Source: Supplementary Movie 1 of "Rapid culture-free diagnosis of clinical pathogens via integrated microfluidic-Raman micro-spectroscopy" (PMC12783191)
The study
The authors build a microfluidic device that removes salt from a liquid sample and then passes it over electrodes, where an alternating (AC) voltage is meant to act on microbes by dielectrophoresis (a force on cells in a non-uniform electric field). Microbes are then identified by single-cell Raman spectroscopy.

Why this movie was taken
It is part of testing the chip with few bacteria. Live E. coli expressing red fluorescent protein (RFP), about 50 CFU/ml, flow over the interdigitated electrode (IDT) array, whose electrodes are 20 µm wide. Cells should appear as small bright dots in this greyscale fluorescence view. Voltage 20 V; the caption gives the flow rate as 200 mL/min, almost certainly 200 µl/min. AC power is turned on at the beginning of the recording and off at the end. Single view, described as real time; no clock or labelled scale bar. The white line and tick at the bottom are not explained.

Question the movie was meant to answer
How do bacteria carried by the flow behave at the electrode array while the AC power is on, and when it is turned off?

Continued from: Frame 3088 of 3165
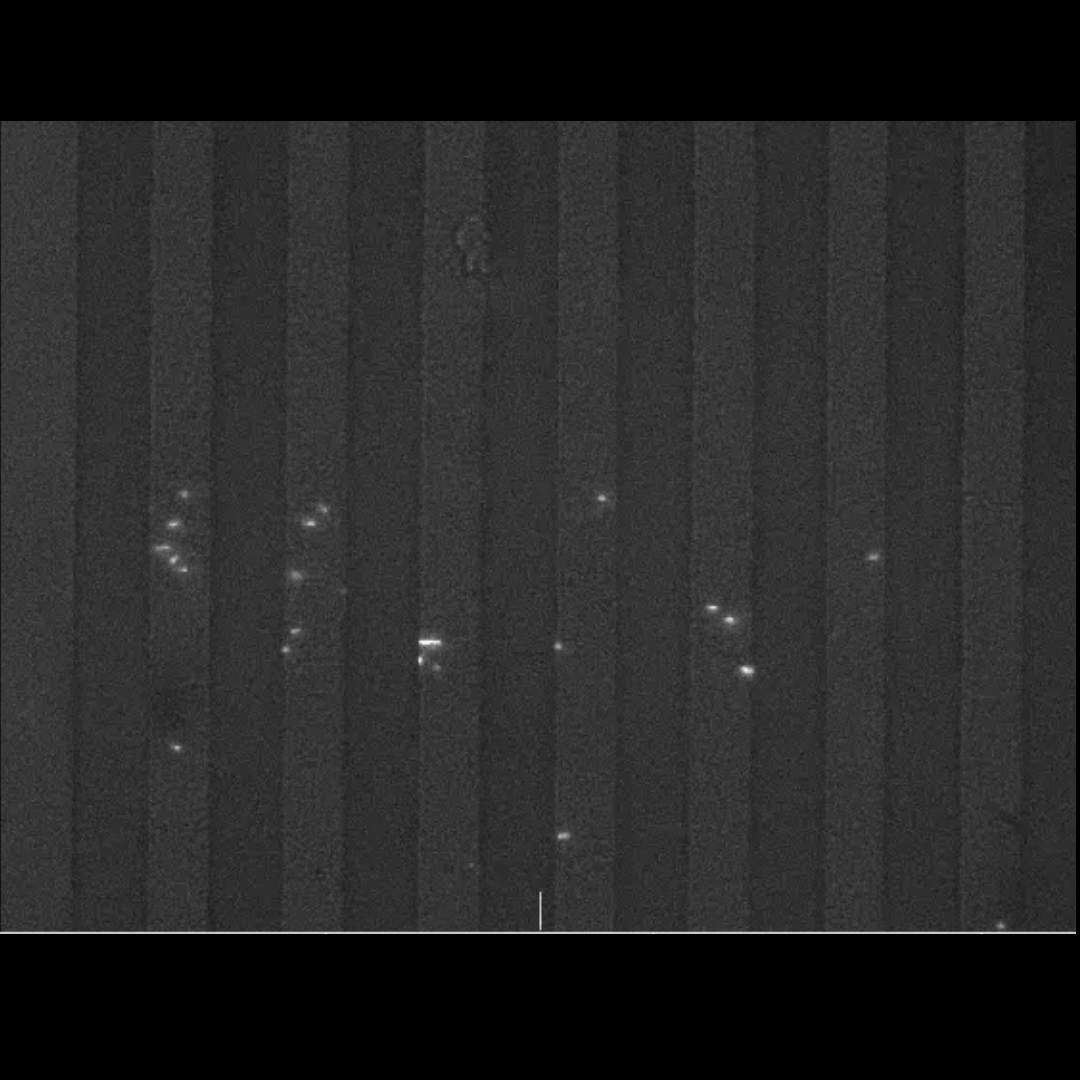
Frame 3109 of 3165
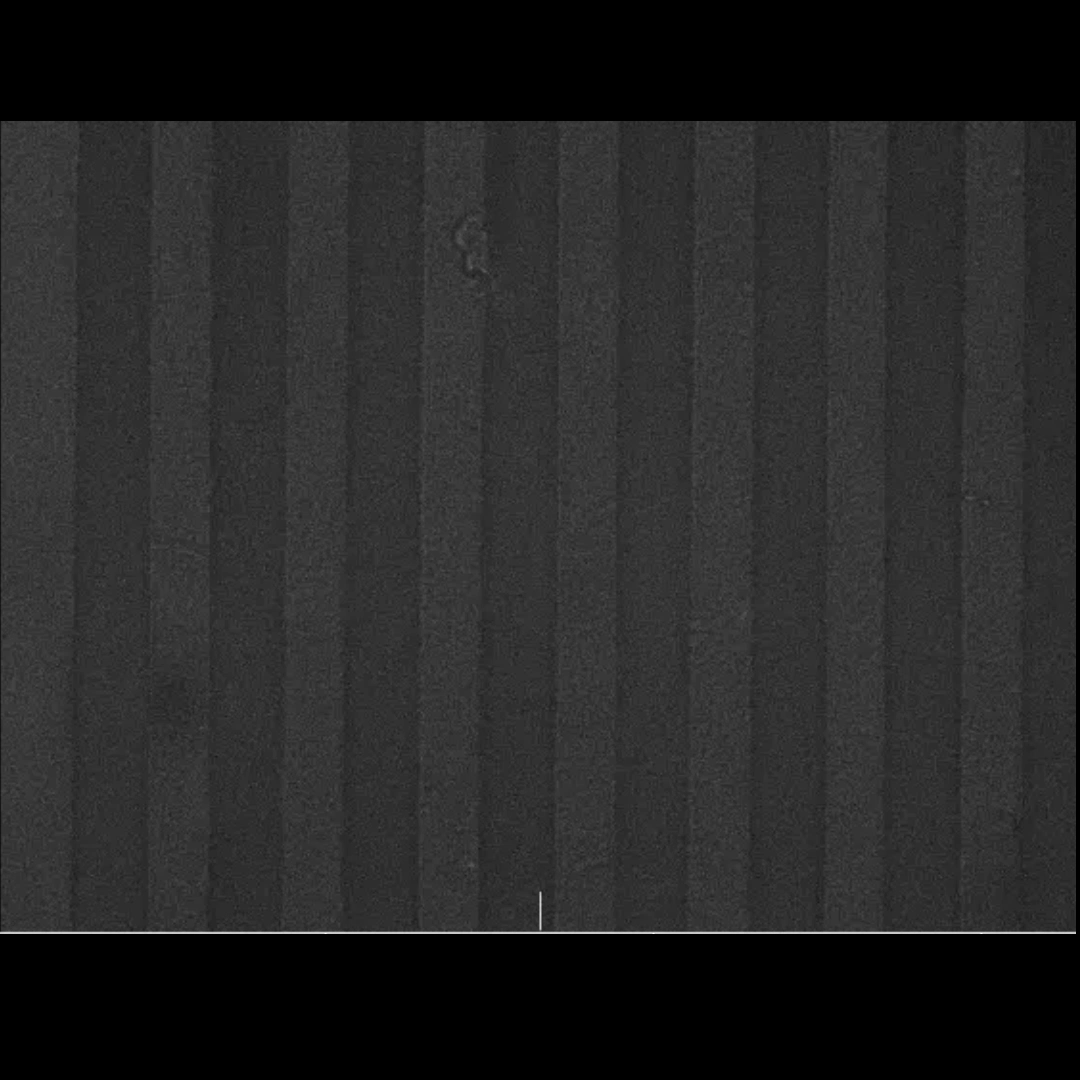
The trap has probably switched off: all of the roughly twenty-five held E. coli disappear together, which points to the electric field rather than adhesion as what was holding them. They are all still at their electrodes at frame 3103, with only local shifts among a few, and by frame 3109 none remains on any stripe. Even the longest rod and the steady edge cells, held through thousands of frames, are gone, so lasting adhesion is unlikely. Earlier slips took one cell at a time and often ended at the next electrode; this loss is simultaneous and without recapture, as expected at power-off.

Drag presumably swept them downstream, but no cell is caught in transit, so direction and speed are unseen. A cut or loss of fluorescence excitation could also erase the cells here. However, in the same study's 40 V movie of these cells, about a hundred vanish within one second of a labelled power-off while a few keep shining, so mass release is real in this device. The faint low speck persists and is debris or truly stuck, while the dim far-edge spot on the second stripe, now gone, was probably a cell.

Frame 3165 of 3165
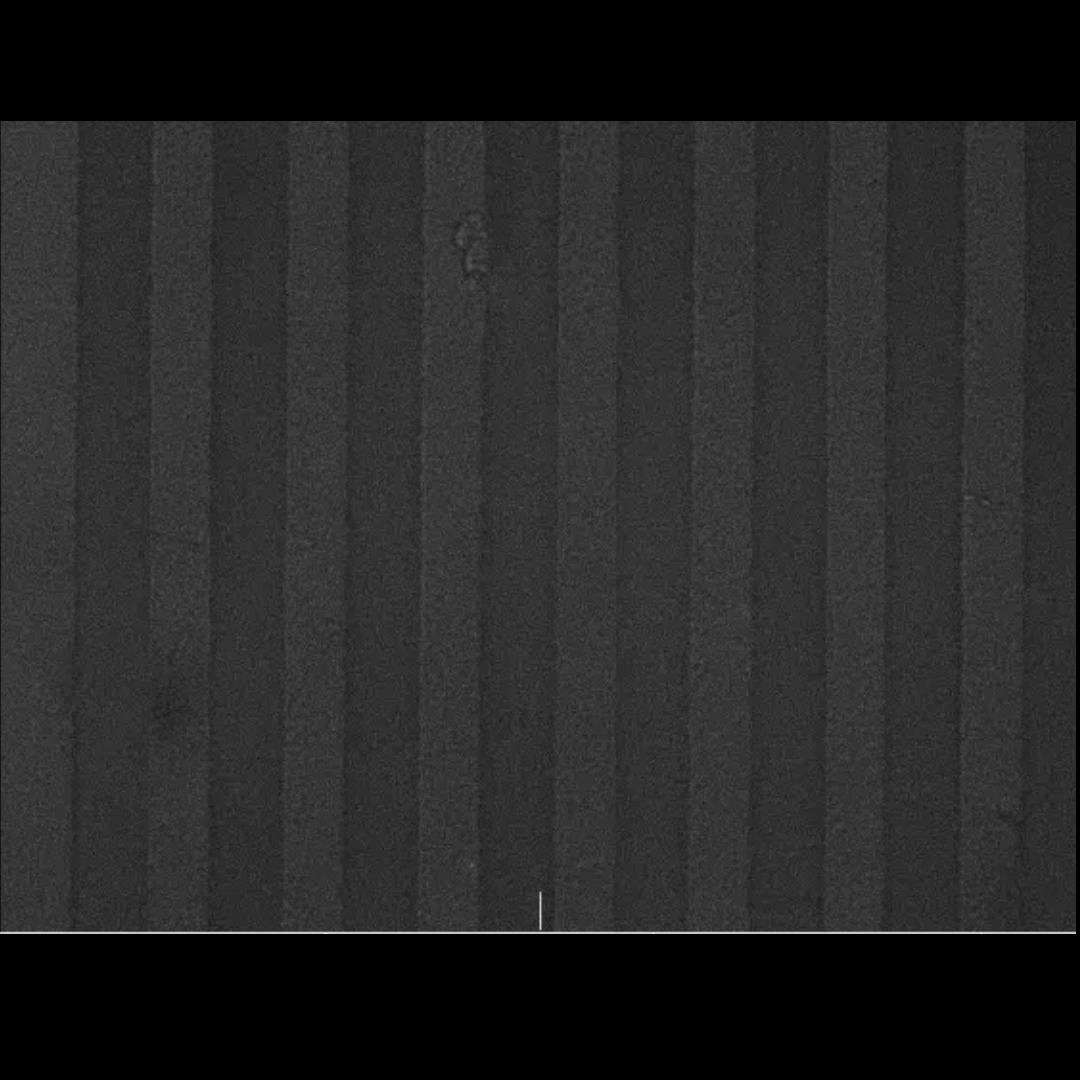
The array stays empty to the end: no E. coli reappears on any electrode in the 56 frames after the mass release. Without the field, cells presumably lose their induced polarization almost at once and become passive passengers of the flow again, so electrodes that recaptured slipped cells earlier no longer stop them. Firm adhesion would have left some cells behind, but only the faint speck and the ring-shaped patch remain, both there since the first frame.

The lack of new captures adds little by itself, because roughly twenty-five cells took some 3,100 frames to collect. No cell was seen leaving, and the stripes could stay visible by scattered light even if RFP excitation failed. Still, gradual capture followed by abrupt, complete loss best fits reversible positive dielectrophoresis. Whether the released cells are alive cannot be judged here.

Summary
*E. coli* in this chip are pulled between flow drag and a field that polarizes their conductive cytoplasm. In low-salt medium, positive dielectrophoresis can draw intact cells toward steep field near electrode edges. RFP reports only where cells are.

The array starts empty. The first cell stops at frame 157, and the array holds five by about 600, eleven by 1450, about sixteen by 2129 and about twenty-five by 3103, several of them dim. New cells appear apart from older ones or far too fast for division, so this is capture from the flow. Held cells lie on the lighter stripes, probably the electrodes. The hold is soft: many drift across or slide along their stripe, and some rest at either edge. Single cells sometimes slip, usually to be caught again downstream, as between frames 3013 and 3031, and one newcomer touched three stripes in turn before stopping (frames 1243 to 1261). Not all are kept: one passed between electrodes and was lost by 481, and another vanished near 2941. Between frames 3103 and 3109 all cells disappear together, and none returns by 3165.

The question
Bacteria are stopped one by one at the array, held for up to thousands of frames while still shifting locally, then lost all at once. This answers the question partly, though strongly for the overall behaviour. Frames 157 to 3103 show capture and retention; 3103 to 3109 shows the collective loss, with 3165 confirming an empty array. The pattern best fits a reversible field trap with little lasting adhesion. Power-off is inferred from the caption, no cell is seen being swept away, and a cut or lost excitation could look similar here. The study's 40 V movie of the same strain supports release: no new cell stops in its short pre-power period, captures begin within about two seconds of labelled power-on, and about a hundred cells vanish within a second of labelled power-off, while three cells still shine, one of them already stuck before power. Missed cells are not counted, so capture efficiency remains unknown.

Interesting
First, the hold looks weaker at this voltage. At 40 V about 96% of the cells sit within roughly 2.5 µm of a stripe edge and most do not move in 20 s; at 20 V only about a third of detections do, little more than chance. A force that grows with the square of the field explains this, though the two movies also differ in cell density. Size is not the main factor here: the longest rod wandered early, while a small cell on the first stripe stayed within 0.3 µm for some 1,700 frames. Stepping the voltage on one chip while measuring cell depth would test it.

Second, trapped cells move in opposite directions and sometimes reverse. Uniform steady drag cannot explain this; AC-driven swirling flow or swimming could. AC electroosmosis carries *E. coli* at around 100 µm/s near coplanar electrodes in other work, but at kilohertz frequencies (PMC6175930), and the frequency here is not given. Comparing motile cells, non-flagellated mutants and tracer beads would separate these.

Third, about twenty-five cells collected in one view. If recorded at roughly 30 frames per second, which is unstated, the dose predicts only about 17 culturable cells for the whole chip; at half that rate it predicts about 34. Colony counts may miss nonculturable cells or clumps, or the stated dose, flow or frame rate may be off. I am unsure; parallel plating, direct counts and viability staining with timestamps would tell.

